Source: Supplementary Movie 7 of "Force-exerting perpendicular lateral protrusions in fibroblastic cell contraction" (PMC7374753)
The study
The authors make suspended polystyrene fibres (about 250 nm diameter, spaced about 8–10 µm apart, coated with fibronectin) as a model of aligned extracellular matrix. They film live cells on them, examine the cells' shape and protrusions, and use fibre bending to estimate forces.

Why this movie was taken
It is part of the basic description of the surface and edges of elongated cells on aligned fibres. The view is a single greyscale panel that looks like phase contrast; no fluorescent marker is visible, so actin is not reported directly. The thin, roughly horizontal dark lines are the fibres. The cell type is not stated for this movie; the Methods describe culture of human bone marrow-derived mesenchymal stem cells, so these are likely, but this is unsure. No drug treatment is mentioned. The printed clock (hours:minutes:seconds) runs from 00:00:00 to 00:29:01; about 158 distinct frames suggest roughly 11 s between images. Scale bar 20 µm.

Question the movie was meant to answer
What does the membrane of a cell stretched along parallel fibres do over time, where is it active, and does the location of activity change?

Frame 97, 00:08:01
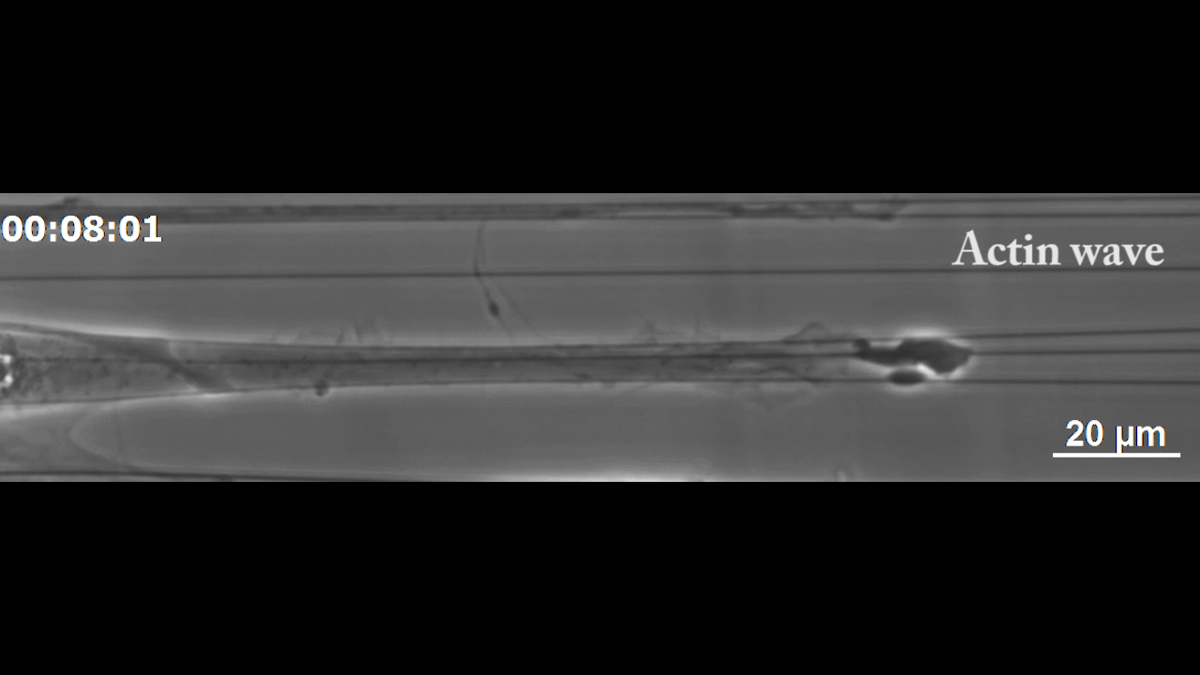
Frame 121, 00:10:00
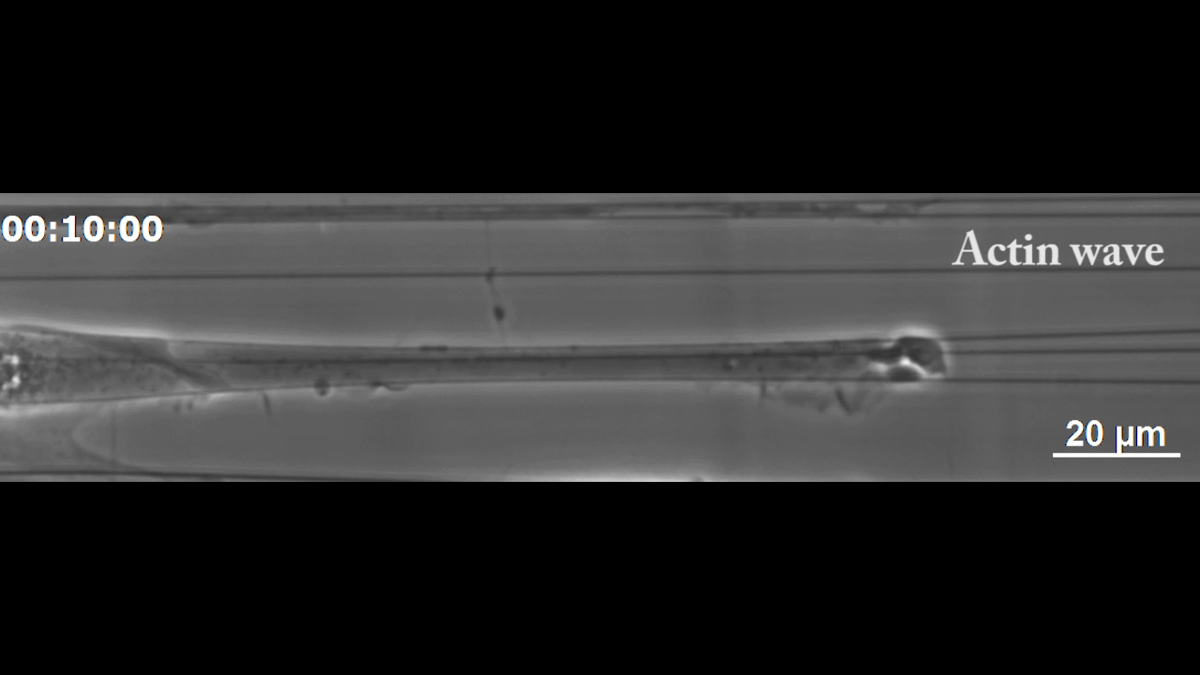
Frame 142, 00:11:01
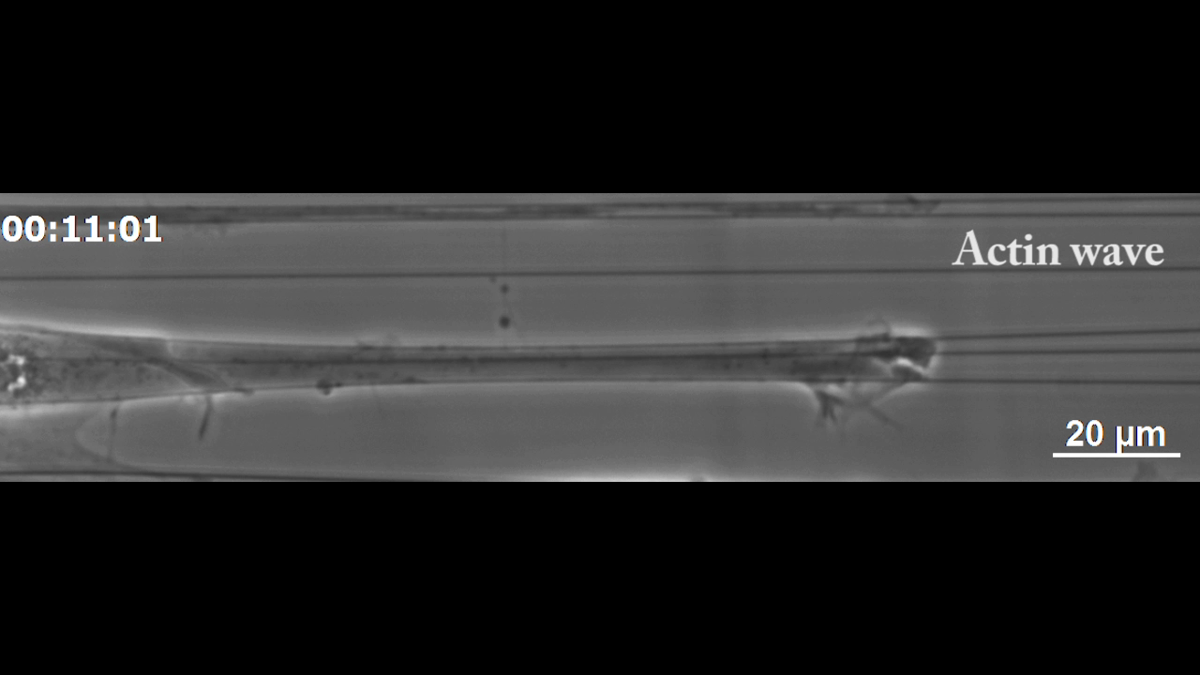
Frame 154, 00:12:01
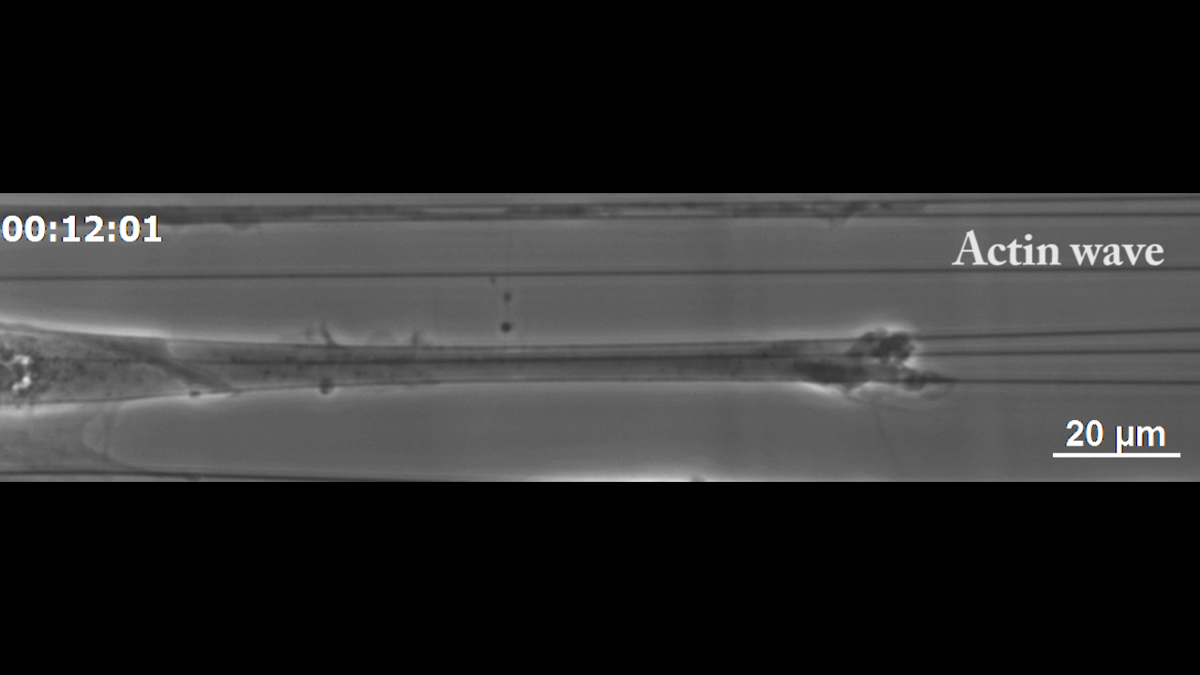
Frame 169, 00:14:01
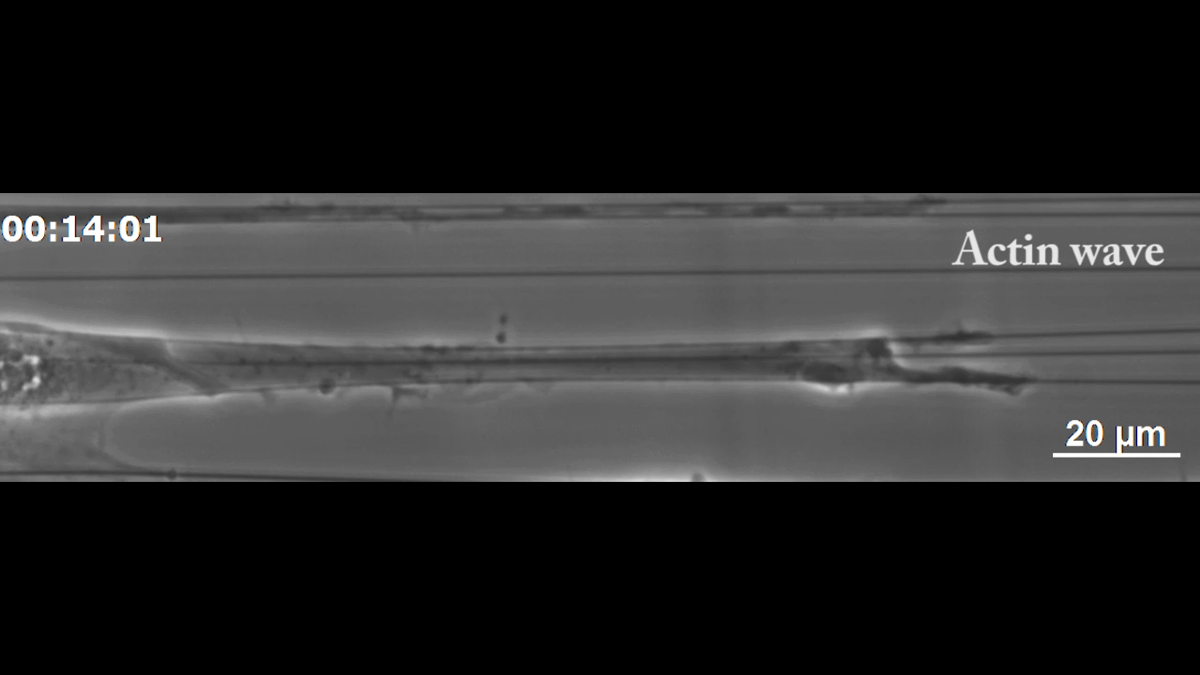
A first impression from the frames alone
Ruffles nearing the end coincide with retraction as well as growth. Seen: the blunt tip starts to draw in at about 00:07-00:08, as the first ruffle set comes up behind it. It keeps retracting to 00:12:01, and the lower arm then shoots out. The second set folds in short of the end (about 00:21-00:22) and the end stays stalled. The third set nears the knot at 00:28-00:29, and the lower arm then loses 3-4 µm in one minute. The notes linked ruffle arrival only to growth; across the three sets, arrival goes with retraction, followed by growth in the one case that can be followed. Inference: an arriving ruffle may carry contractility or adhesion turnover that first loosens the end and then resupplies it. Two arrivals and one failure are few, and the lower arm had been slipping slowly before the third set arrived.

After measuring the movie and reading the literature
Cell tip slips back, then ruffle extends it
In one of two cells in this film, the end of a cell stretched along fibres pulled back sharply as a membrane ruffle came up behind it and then shot forward, as described for nerve-cell tips, but one such event does not show that the ruffle caused the pull-back.

A cell stretched along three fibres sends ruffles from its body to its far end. The first reader proposed that arrival goes with retraction and then growth, because the ruffle loosens the end and resupplies it.

What cannot be tested comes first. The film is unlabelled and has 30 images one minute apart, so contractility and adhesion turnover are untested, and three ruffle sets are too few to correlate.

One of three sets behaves as described. In set 1 the blunt tip slips 0.12 um/min for seven minutes, then draws in several-fold faster (peak 2.5 to 6 um/min, depending on the edge chosen) as the front closes from about 21 to 6 um; the lower arm then shoots out at 6-8 um/min. Set 2 stalls 34-38 um short and the tip hardly moves. Set 3 does show the tip losing 3-5 um in the final minute, but its visible front is still about 30-40 um away, as in set 2; faint patches near the knot at 26 min leave doubt.

A second cell in the field gives mixed evidence. Its tip grows about 16 um as ruffles first reach it, with no pull-back by eye, though the tracker dips 2.4 um at 0-2 min; before its second surge it dips about 2 um. A late patch 14-20 um from its tip brings no faster slip.

Movie 16, one process sampled every 20 s or so, shows slip at about 1 um/min and surges; in two of them an incoming front can be followed by eye to the tip. Two of four usable fits quicken late and two slow. The first slip, before I cut it at an edge jump, was flat early and fast late, which goes against constant slip. Front distance was not measured there.

My preferred account, at about even odds, is that tips slip slowly until a ruffle reaches them, and that set 1 adds something more: pulling by the wave, or a local detachment that happened to coincide. One event cannot separate these, so the proposed cause is undecided.

The source paper shows this cell in Fig. 2a for the wave alone, and the passages read do not discuss the tip. The nearest paper opened reports the same order in neurons: retraction onto the wave, merging, advance, and loss of the retraction without myosin II. What is left as new is the cell type and setting, in one clear event. Many cells at 5-10 s intervals, with myosin and paxillin markers, would decide it.

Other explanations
1) The arriving wave pulls or loosens the tip, then feeds it (first reader; neuron-like). About 30%. For: set 1 acceleration from 21 to 6 um and regrowth (1 event); dip before the second cell's second surge; 2 of 4 Movie 16 fits quicken late. Against: second cell's first arrival, no pull-back by eye; patch at 14-20 um without faster slip at 29 min; set 3 retracts without clear arrival.
2) Local detachment by chance. About 17%; best reading of set 3, where the arm thins and its end rounds up with the front 30-40 um away. Against for set 1: the timing match, n=1.
3) Artefact. Under 3%: repeated frames affect only the stated sampling; no vertical shift; by eye neighbouring structures do not jump with the tip.

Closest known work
Nearest: PMC5741660 (opened, passages read). In hippocampal neurites the growth cone retracts ~15-20 um towards an approaching actin wave, merges with it and advances; the pulling is credited to Flynn et al. 2009; myosin II inhibition abolishes the retraction. Same: order of events in set 1. Differs: labelled neurons and almost every neurite, against one clear event of ~6-9 um in an unlabelled mesenchymal or fibroblastic cell on fibres. Left as new: only the cell type and setting.
PMC12457675 (opened, passages): alternating growth-cone retraction and extension on nanoridges, said to be typical of actin waves; neurons.
PMC4805541 (abstract only): actin waves direct transport and neurite growth.
PMC10497540 (abstract only): protrusions coil round fibres; no wave-linked retraction in the abstract.
PMC7374753 (source): waves in these cells, effect on the tip not described in passages read.

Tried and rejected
~11 s sampling (it is 1 min). Automatic front detection below the process after 22 min (moving cell body raises the signal; set 3 read by eye). Movies 1 and 5 as repeats (3-min steps). Movie 16: first slip fit cut to frames 26-33 after an edge jump; upper-gap fit of slip 2 (0.14 early, 1.08 late) not used because it jumps edges, though taken literally it would favour late speed-up; automatic surge-front trace too noisy. No cross-correlation: too few arrivals.

